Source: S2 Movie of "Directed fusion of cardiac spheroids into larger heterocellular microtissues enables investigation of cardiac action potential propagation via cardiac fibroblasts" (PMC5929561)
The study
The authors grow scaffold-free 3D spheroids of neonatal rat ventricular cardiac myocytes (CMs), cardiac fibroblasts (CFs) or mixtures in non-adhesive agarose wells. They use these spheroids as building blocks, placing them next to each other, and ask how pairs of the same or different composition behave.

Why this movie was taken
It is an example of a mixed pair, one CM spheroid and one CF spheroid. Each was cultured alone for 3 days in 3D, then both were put in one round-bottomed agarose microwell. The CFs were infected with an adenovirus encoding red fluorescent protein before spheroid formation, so red marks the CF spheroid; the CM spheroid has no fluorescent label and appears dark. Single panel, phase contrast merged with red fluorescence. The caption says one image every hour over 19 h after assembly, but the file has 49 frames, so the time per frame is unsure; no clock is printed. The caption gives the scale bar as 100 µm, but the stated 800 µm well diameter suggests it may be larger.

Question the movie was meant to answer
How do the shape, the overall length and the contact region of the pair behave over time, and where is the red label?

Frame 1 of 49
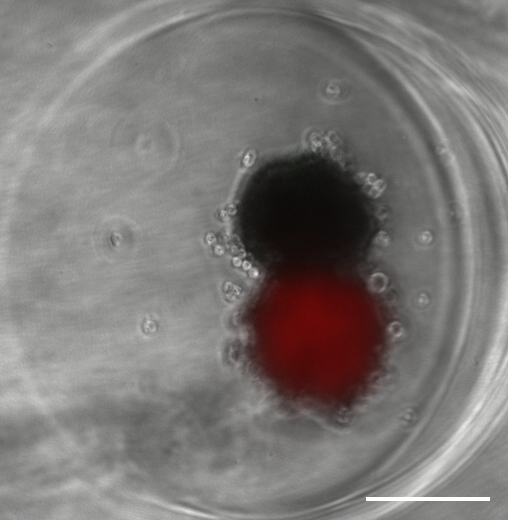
Two living microtissues have just been brought together: a spheroid of cardiac myocytes and one of cardiac fibroblasts, each compacted alone for three days. Agarose offers the cells nothing to grip, so they can hold only each other and the matrix they secrete. In other work, cadherin adhesion, integrin-matrix binding and actomyosin tension give such aggregates a tissue-like surface tension. Touching spheroids therefore tend to enlarge their contact and round up as one body, and mixed types may sort, with the less cohesive tissue spreading over the other. The experiment asks whether this pair shortens and merges that way, and whether the RFP-expressing fibroblasts stay put, invade or envelop the myocytes.

At this point the pair already touches but keeps two separate identities. The spheroids are similar in size and meet at a waist with a notch on each side, so the outline is still a figure eight. RFP fills the fibroblast spheroid and fades at the junction, while the myocyte spheroid is dark, being unlabelled and dense enough to block light. This blurred projection cannot show whether cells have begun to cross. Rounded single cells around both spheroids are probably shed, dying or never incorporated. Beating cannot be judged from one frame.

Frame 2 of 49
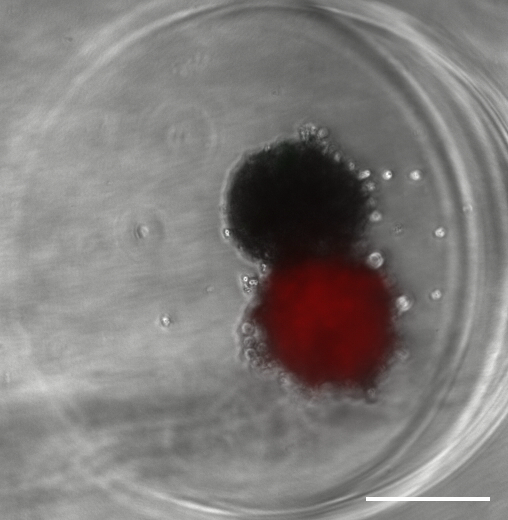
The joined pair turns by roughly 10° while the tissues themselves barely change shape. The myocyte and fibroblast spheroids change direction relative to each other yet stay joined, so their junction is probably already adhesive, perhaps through cadherins and shared matrix, although two spheroids simply resting together in a curved well could also turn this way. The whole field and its focus shift in the same step, so which spheroid moved within the well cannot be read. The motion is more likely passive settling than migration, since agarose gives the cells no traction and loose cells also drift.

Fusion has not advanced: end-to-end length is nearly unchanged, and the waist looks about a tenth narrower, with the notch on one flank clearer. Sharper focus and the clearing of loose cells from that notch account for part of this, and focus explains the patchier RFP. RFP still stops near the junction, with no visible fibroblast stream over or into the myocytes. Fewer loose cells flank the myocyte spheroid beside the notch, but whether they joined the tissue or drifted away is unclear.

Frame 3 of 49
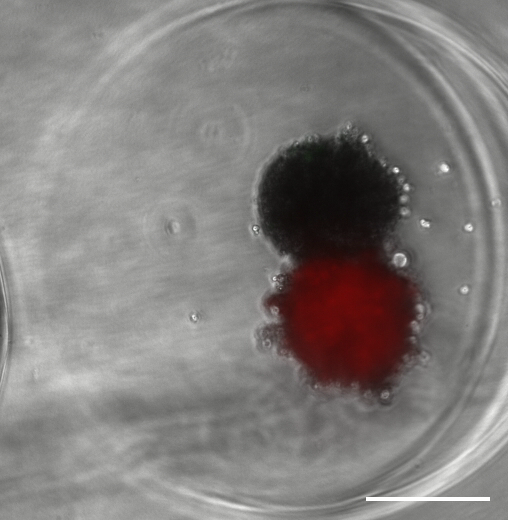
The fibroblast spheroid is reshaping at its surface while fusion stays almost still. Its outer flank, away from the loose cells, now carries two blunt lobes where a row of rounded cells sat before. The lobe nearer the waist contains RFP, so it includes labelled fibroblasts; the other is dim and may be weakly infected or dying cells. Fibroblasts at the rim are probably rearranging, with cortical tension and cell-cell adhesion pulling unevenly, although slight rolling of the spheroid or a focus change could also bring existing lobes into profile.

The myocyte spheroid keeps its width and rounded outline. Allowing for a shift of the whole field, the pair has barely moved within the well, and its axis may have swung slightly back, which favours passive settling. End-to-end length and waist width are essentially unchanged, and a large round cell still sits in one notch. RFP still fades at the junction, with no clear fibroblast advance over the myocytes.

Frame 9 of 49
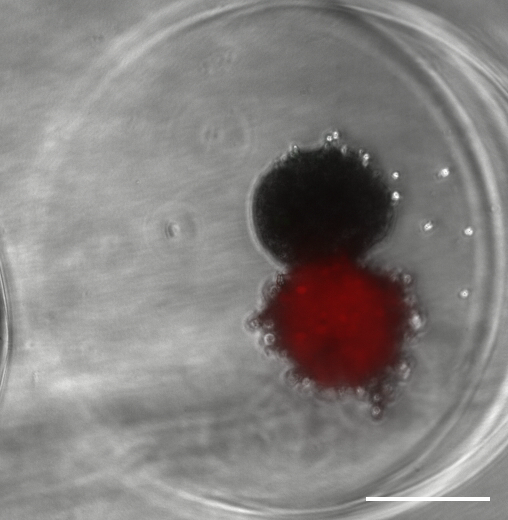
The two spheroids tighten while the pair fails to merge further. The myocyte spheroid becomes smoother and rounder as its far end draws in and its flanks lose their ragged fringe of cells. Both bodies lose about 4% of their diameter, and the pair shortens by about 5%, mostly along the myocyte half. The waist narrows by more than a tenth and the notches deepen. Compaction therefore probably outpaces neck growth for now: in other work, pairs of 3-day-old spheroids that were still compacting also narrowed at the neck as they shrank (PMC7387529). Rotation of the pair or clearing of loose cells could exaggerate this.

The large round cell in one notch settles closer to the junction, then disappears from view; incorporation, loss and movement out of focus all remain possible.

The fibroblast spheroid keeps a rough, changing rim, with rounded cells collecting in a short tail at its far end. The two lobes noted earlier did not last, so they were transient rim shapes rather than directed outgrowth. RFP tapers into the waist and a few brighter spots appear inside the spheroid, but labelled fibroblasts do not visibly envelop the myocytes.

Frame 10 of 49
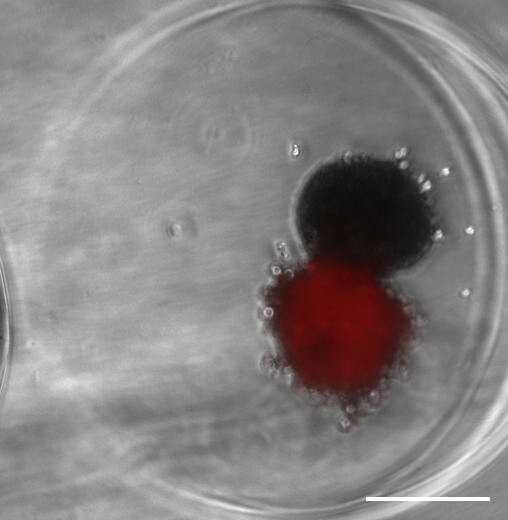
The two tissues now behave as one mechanically joined body: the pair swings by about 20° between consecutive frames, and both halves turn together. The myocyte spheroid sweeps through the larger arc while the fibroblast spheroid turns nearly in place, carrying its short tail and at least one rounded rim cell through a similar angle. This weakens the earlier alternative that the spheroids merely rest against each other; the junction probably transmits torque through adhesion.

Several nearby loose cells barely move, so this is not a shift of the whole field. Settling in the curved well, disturbance or myocyte contractions could drive the turn, but beating is not resolved here. A cell at the myocyte rim seems to be left behind, suggesting weak attachment.

Fusion itself hardly advances: length and waist are similar, allowing for the new viewing angle. A brighter RFP spot now lies at one notch, which may be an existing fibroblast rotated into view rather than one invading.

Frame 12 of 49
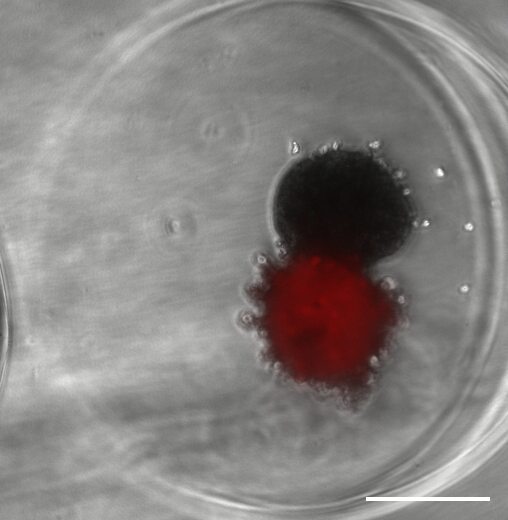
The joined spheroids rock as one body rather than turning steadily. Their axis first tilts roughly 10° further, then swings back past its starting angle as the pair shifts sideways within the well. The fibroblast tail moves opposite to the myocyte end each time, as expected for a mechanically coupled body. Non-adhesive agarose probably lets small forces, such as settling, fluid disturbance or unseen beating, move it; the reversal argues against sustained directional migration.

Fusion remains nearly stalled, with similar length and waist width. The fibroblast rim is more labile: its narrow tail becomes a broad, blunt cap, and knobs stand out on the flank, some faintly RFP-positive. Cell rearrangement or rolling could explain both. The brighter RFP spot now sits inside the junction's edge, but rolling is as plausible as migration. The small cells that now appear in the notch hardly moved; the myocyte spheroid came to them, so their contact does not show active recruitment.

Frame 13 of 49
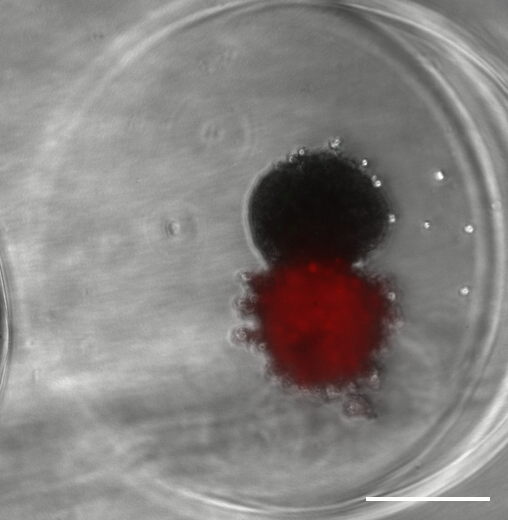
The joined pair keeps rocking as one body, while a small group of cells at the far end of the fibroblast spheroid works loose. The axis turns by roughly 10°: the myocyte spheroid sweeps sideways, the fibroblast body turns almost in place, and its flank knobs follow the same rotation. Rounded cells on the myocyte rim travel with it, whereas a free cell just beyond it stays put, so those rim cells are attached.

The broad fibroblast cap has become a smoother end with a faintly RFP-positive clump on a narrow neck. Strong cohesion in the main body, with weak adhesion of these cells, could exclude them; they may be unhealthy. Rolling could also bring an existing stalk into profile, and complete detachment is not shown.

Length without the tail and waist width hardly change. The brighter RFP spot remains at the junction's edge, giving no sign of fibroblast advance. The small cells beside one notch are no longer visible; their fate is unclear.

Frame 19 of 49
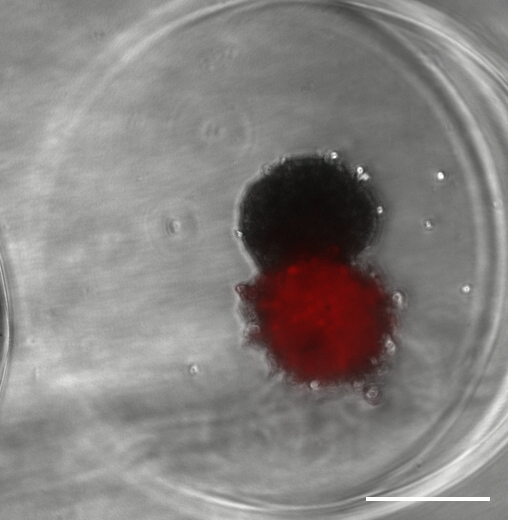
The pair settles into a calmer phase, and its junction may be starting to consolidate. The large swings give way to a tilt of only a few degrees. End-to-end length falls by a few percent and the waist appears slightly wider, though it fluctuates enough that rolling could explain much of this. If real, the likely cause is adhesion and tissue tension finally offsetting the earlier notch deepening.

The fibroblast front now bulges convexly toward the myocytes. A few dim RFP-positive spots persist just beyond the brighter edge without moving steadily deeper, so they suggest overlap or limited mixing at the interface rather than invasion.

The fibroblast rim keeps turning over: the flank knobs shorten and a large rounded cell appears at one notch, with a similar one later further along the flank. The stalked clump soon vanishes and other rounded cells gather at that end, so its "working loose" remains unproven; rolling or loss fits equally well. The myocyte spheroid stays smooth, with small rounded cells gathered on its surface.

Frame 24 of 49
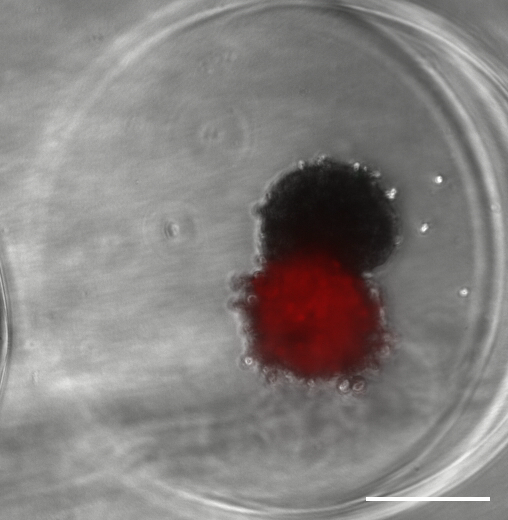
The pair resumes rocking as one body, so the calmer phase noted earlier did not last: the axis tilts a little further, then reverses through more than 20°. The myocyte spheroid sweeps the wider arc and carries its attached rim cells, while free cells nearby barely move. This again fits a mechanically coupled junction.

Fusion may inch forward. Overall length falls by a few percent, the waist holds or widens slightly, and one notch becomes shallower while the opposite one stays sharp. The RFP-positive front remains a smooth dome, with myocyte tissue shouldering around it on one side. Myocytes may be starting to cup the fibroblasts, but a tilted interface could look the same. The dim RFP spots beyond the front move no deeper, so invasion still lacks support.

Fibroblast knobs, some RFP-positive, lengthen on one flank and then shorten, and the rounded cells at the far end change again. This is probably local rim rearrangement, although rolling contributes.

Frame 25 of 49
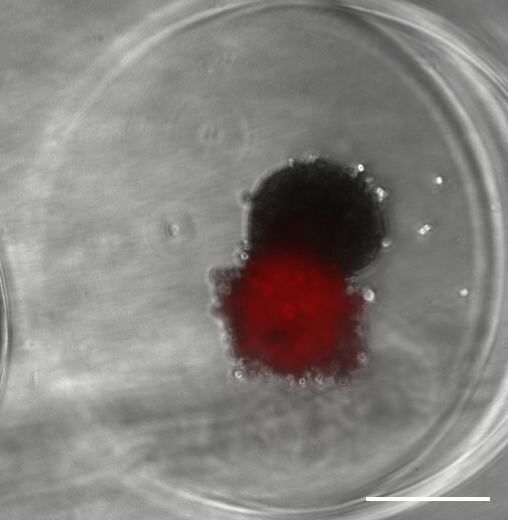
The joined pair slides sideways through the well as one body, and its junction holds without fusing further. Both spheroids move the same way, the fibroblast one slightly farther, so the axis tilts only about 5°. A cell cluster on the myocyte rim travels with them while free cells nearby stay almost still. End-to-end length and waist width are essentially unchanged.

The fibroblast rim changes more. Its flank knobs now form a broad, square shoulder beside one notch, making that notch look deeper, while an RFP-positive bulge and a bright rounded cell stand out on the other flank. Weakly cohesive rim cells may be rearranging around a tighter core, but rolling could bring the same features into profile. The rim's dim RFP could reflect thinner tissue, weaker expression or unhealthy cells.

The myocyte spheroid stays smooth and round. The RFP front keeps its dome shape at the junction; brighter spots inside the fibroblast spheroid are clearer, probably through focus, and do not indicate invasion.

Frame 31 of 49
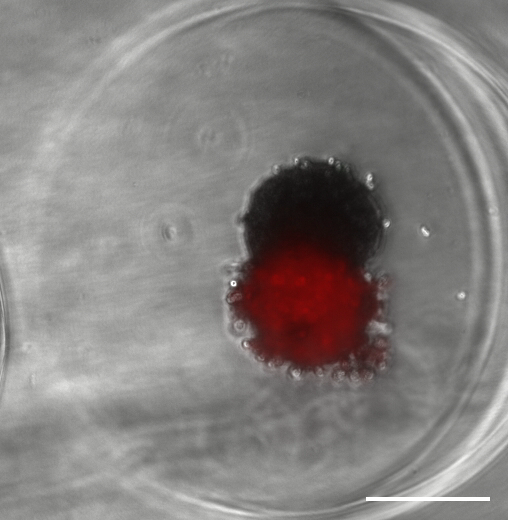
The joined pair now gains a little ground toward fusion, as its contact broadens while both spheroids keep their identities. The fibroblast spheroid swings in beneath the nearly stationary myocyte spheroid, straightening the axis by roughly 10°. This reverses the usual pattern, in which the myocyte end travelled farther, so neither tissue is a fixed pivot. The waist widens by about a tenth, the notch that had stayed sharp becomes shallower, and the length falls slightly. Adhesion and tissue tension probably drive this, but rotation could expose a wider side of the junction.

The fibroblast rim remodels faster than its core. The square shoulder recedes into scattered rounded cells, while an RFP-positive lobe becomes more distinct at the opposite far corner, behind a cleft. Labelled fibroblasts are therefore part of this loose rim, probably through weak cohesion, though rolling may contribute.

A dim RFP spot near the notch stays briefly beyond the main front, then is lost from view; the domed front still shows no sustained invasion or envelopment.

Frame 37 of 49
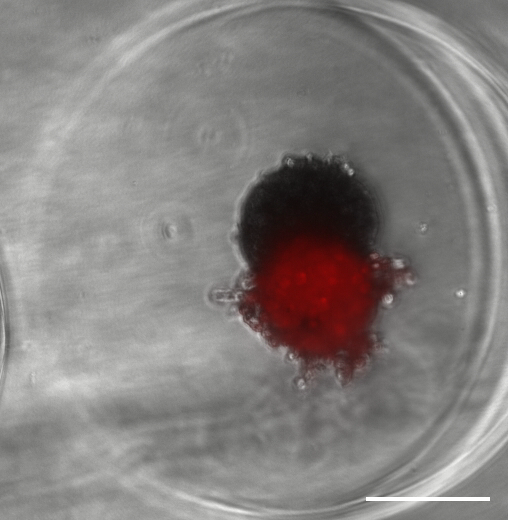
The RFP-positive fibroblast front moves deeper into the myocyte outline while the loose fibroblast rim gathers into distinct clumps. The centres of the two bodies draw about 14% closer, the dark myocyte cap beyond the front loses about a tenth of its depth, and the waist widens by about 6%. Both bodies keep nearly their full diameter, so this is closer approach rather than compaction: either the myocytes are cupping the fibroblasts, or the pair is tilting so that one spheroid overlaps the other in projection. The pair as a whole shortens by only a few percent because the rim bulges outward.

A knob on one flank, close to the waist, lengthens over the first few frames into a stalk of RFP-positive fibroblasts tipped with rounded cells, then persists, bending slightly. The far-corner lobe also draws out and later looks split, and a short, thin row of cells newly projects from the opposite flank. These are probably poorly adhering or unhealthy cells kept out of the main body, since agarose gives them nothing to crawl on. Rolling could reveal some of them, but the stalk's stepwise growth and persistence make real rearrangement more likely here than for the earlier, fleeting knobs.

The myocyte spheroid stays smooth and round as the axis tilts about 10°. The RFP front remains domed, and the stalk points outward rather than over the myocytes.

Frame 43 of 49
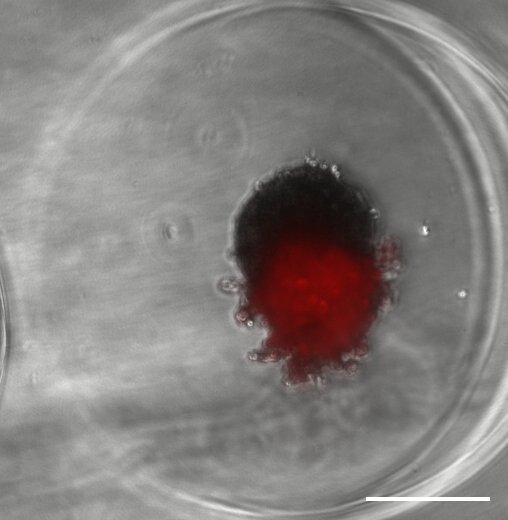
The contact is consolidating slowly while the fibroblast rim keeps rearranging around a nearly stationary core. The waist widens slightly and the myocyte cap flattens by a few percent, making the outline more egg-shaped. Adhesion and tissue tension could produce this, although a small tilt would look similar.

The RFP-positive stalk beside the waist does not simply grow. It shortens, extends again, then in the last frame folds against the flank toward the myocytes. Meanwhile the far-end lobe shifts across that end and a cleft opens on the opposite flank, isolating spiky clumps. Bright RFP spots inside the core hardly move, and the stalk and lobe shift in opposing rotational senses, so whole-spheroid rolling explains little of this. Loosely attached cells on flexible stalks, probably jostled by fluid or core contraction, fit better.

The folded stalk places labelled fibroblasts beside the myocyte surface, but adhesion or spreading there is not shown. The main RFP front stays domed, without invasion.

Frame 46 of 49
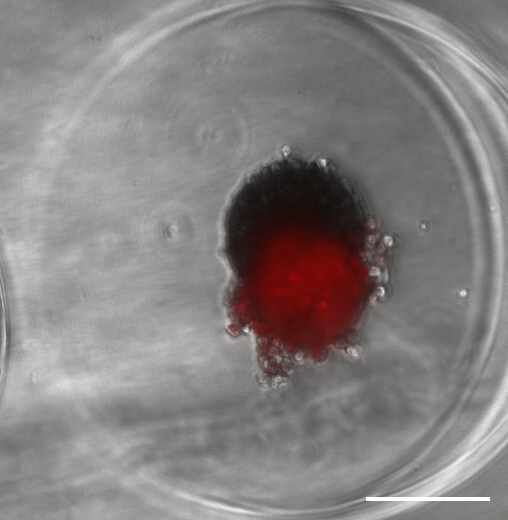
The fibroblast rim is now draping over the junction instead of sticking out from it, while the two cores stay almost unchanged. The folded RFP-positive stalk does not spring back. Over three frames it presses closer and loosens into a row of rounded cells whose leading end lies against the myocyte flank. Such persistence suggests adhesion to the myocytes, although a limp stalk resting there would look the same.

A separate RFP spot appears just inside the myocyte margin beside it and keeps its place through the interval. It may be a fibroblast lying over or under the myocytes, or one beginning to mix at the edge; it moves no deeper.

On the opposite flank, RFP-positive clumps fill the cleft and the two-cell knob merges from view, making that side smoother. The far-end lobe is replaced by a hanging clump of rounded cells nearer that flank, so weakly cohesive cells are still rearranging. Core length and waist width hardly change, and the main RFP front stays domed: local overlap, not envelopment.

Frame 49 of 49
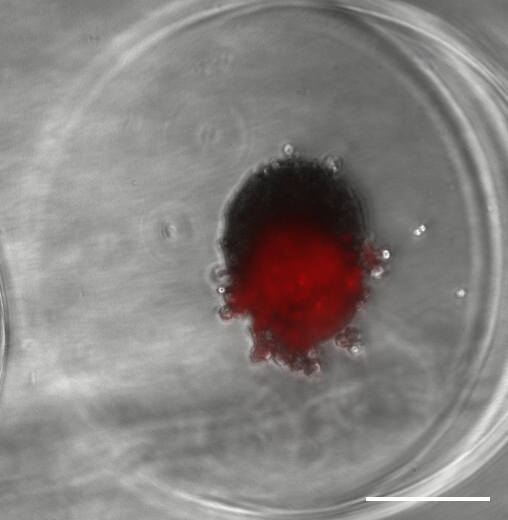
The two cores end the movie joined but not merged, while the loose fibroblast rim keeps gathering into clumps. The row of cells beside the myocyte flank first bunches outward, then shortens into a compact RFP-positive knot at the junction, tipped by two bright rounded cells. Its leading end no longer reaches as far along the myocytes, so the earlier "draping" was not sustained spreading. These cells probably adhere better to one another and to the fibroblasts, although fluid motion could fold them too.

The small RFP spot inside the myocyte margin stays put, consistent with local overlap or mixing. Across the junction, the two-cell knob comes back into view at its old place beside the opposite notch, so it had probably only turned out of profile or focus rather than been absorbed. The hanging far-end clump vanishes, then a ragged RFP-positive fringe forms there.

Core length and waist width change little, the waist gaining perhaps a few percent. Compared with the starting figure eight, the pair is shorter and more egg-shaped, with shallower notches: partial fusion, or closer overlap in projection. RFP remains mainly in the fibroblast half, its domed front flanked by myocytes, which may cup it or simply overlap it in projection.

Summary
Agarose gives the spheroids nothing to grip, so the joined pair is shaped by cell-cell adhesion, secreted matrix and probably actomyosin tension. If the file spans 19 h, each frame is about 0.4 h; if images were hourly, it spans 48 h.

Early (frames 1–10; to about 3.6 or 9 h), the pair kept its figure eight and the waist narrowed as both spheroids compacted by about 4% in diameter. Rotation as one body suggested an adhesive junction. By frame 19 (7 or 18 h) the waist had recovered and the pair was shorter. Rocking continued while the two bodies drew steadily closer and the contact broadened, by frame 37 (14 or 36 h) to nearly nine-tenths of a spheroid's width. By frame 49 (19 or 48 h) the outline was egg-shaped, with ragged RFP-positive clumps around the fibroblast half.

Compared end to end, the change is larger than my stepwise notes implied: the distance between the two centres more than halved. The RFP territory lost only about 6% of its projected area, but the dark myocyte territory lost about 40%, so most of the change is the fibroblast front coming to lie within the myocyte outline. The myocyte surface stayed comparatively smooth while the fibroblast rim kept rearranging.

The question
The movie answers this partly. Shape and length are clear: excluding loose clumps, the pair shortens by a fifth to a quarter, from figure eight (frame 1) to egg (frame 49). The projected contact first narrows (to frames 7–9), recovers (19), then widens until it is nearly as broad as the spheroids (37, 49). RFP remains mainly in the fibroblast half and its rim clumps, but its domed front comes to lie well within the myocyte outline, flanked by dark tissue. That suggests myocytes cupping fibroblasts; vertical overlap could look identical. Fibroblasts do not visibly envelop the myocytes, and only a single small RFP spot sits clearly apart from the front late on. In the same paper's four-spheroid movie, several separate RFP-positive cells come to lie well inside a neighbouring myocyte spheroid's outline, so such crossing can be seen when it occurs, though RFP is displayed brighter there. One projection cannot establish true contact area or cell mixing, and timing is uncertain.

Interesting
1. The myocytes may partly engulf the fibroblasts. The dark cap beyond the RFP front loses over two-fifths of its depth (frames 1, 37, 49). In other systems the tissue with higher surface tension ends up inside (PMC10403547), so the fibroblast core may be the more cohesive. Confidence is low to moderate because of overlap. Label both cell types, image by light-sheet, and measure each spheroid's surface tension.

2. The pair shortens without widening as volume-conserving fusion predicts: the myocyte body's width grows only about 5%, and a solid of revolution with this outline would lose about a quarter of its volume. From about frame 13 to frame 37 the waist is close to what two discs of nearly constant size would give by sliding over each other, so tilting toward the viewer fits as well as fusion; only later is the waist slightly wider than that. Compaction, which also spoils the liquid-drop description in other 3-day-old spheroids (PMC7387529), and cell loss could contribute. The mismatch is fairly clear; its cause is not. Measure 3D volume and cell number, with and without blebbistatin, which inhibits myosin but also stops beating.

3. The fibroblast rim forms RFP-positive stalks and clumps around a core of nearly constant size (frames 37, 49). It may be excluding weakly adhesive or dying cells, perhaps because of adenoviral infection. RFP-expressing fibroblasts in the four-spheroid movie also form ragged stalks while the myocyte spheroids beside them do not, so the behaviour is not peculiar to this pair; that still leaves cell type and infection unseparated. The rearrangement is well supported; exclusion is a guess. Use viability dyes, cadherin staining, and uninfected or label-swapped controls, including fibroblast spheroids alone.

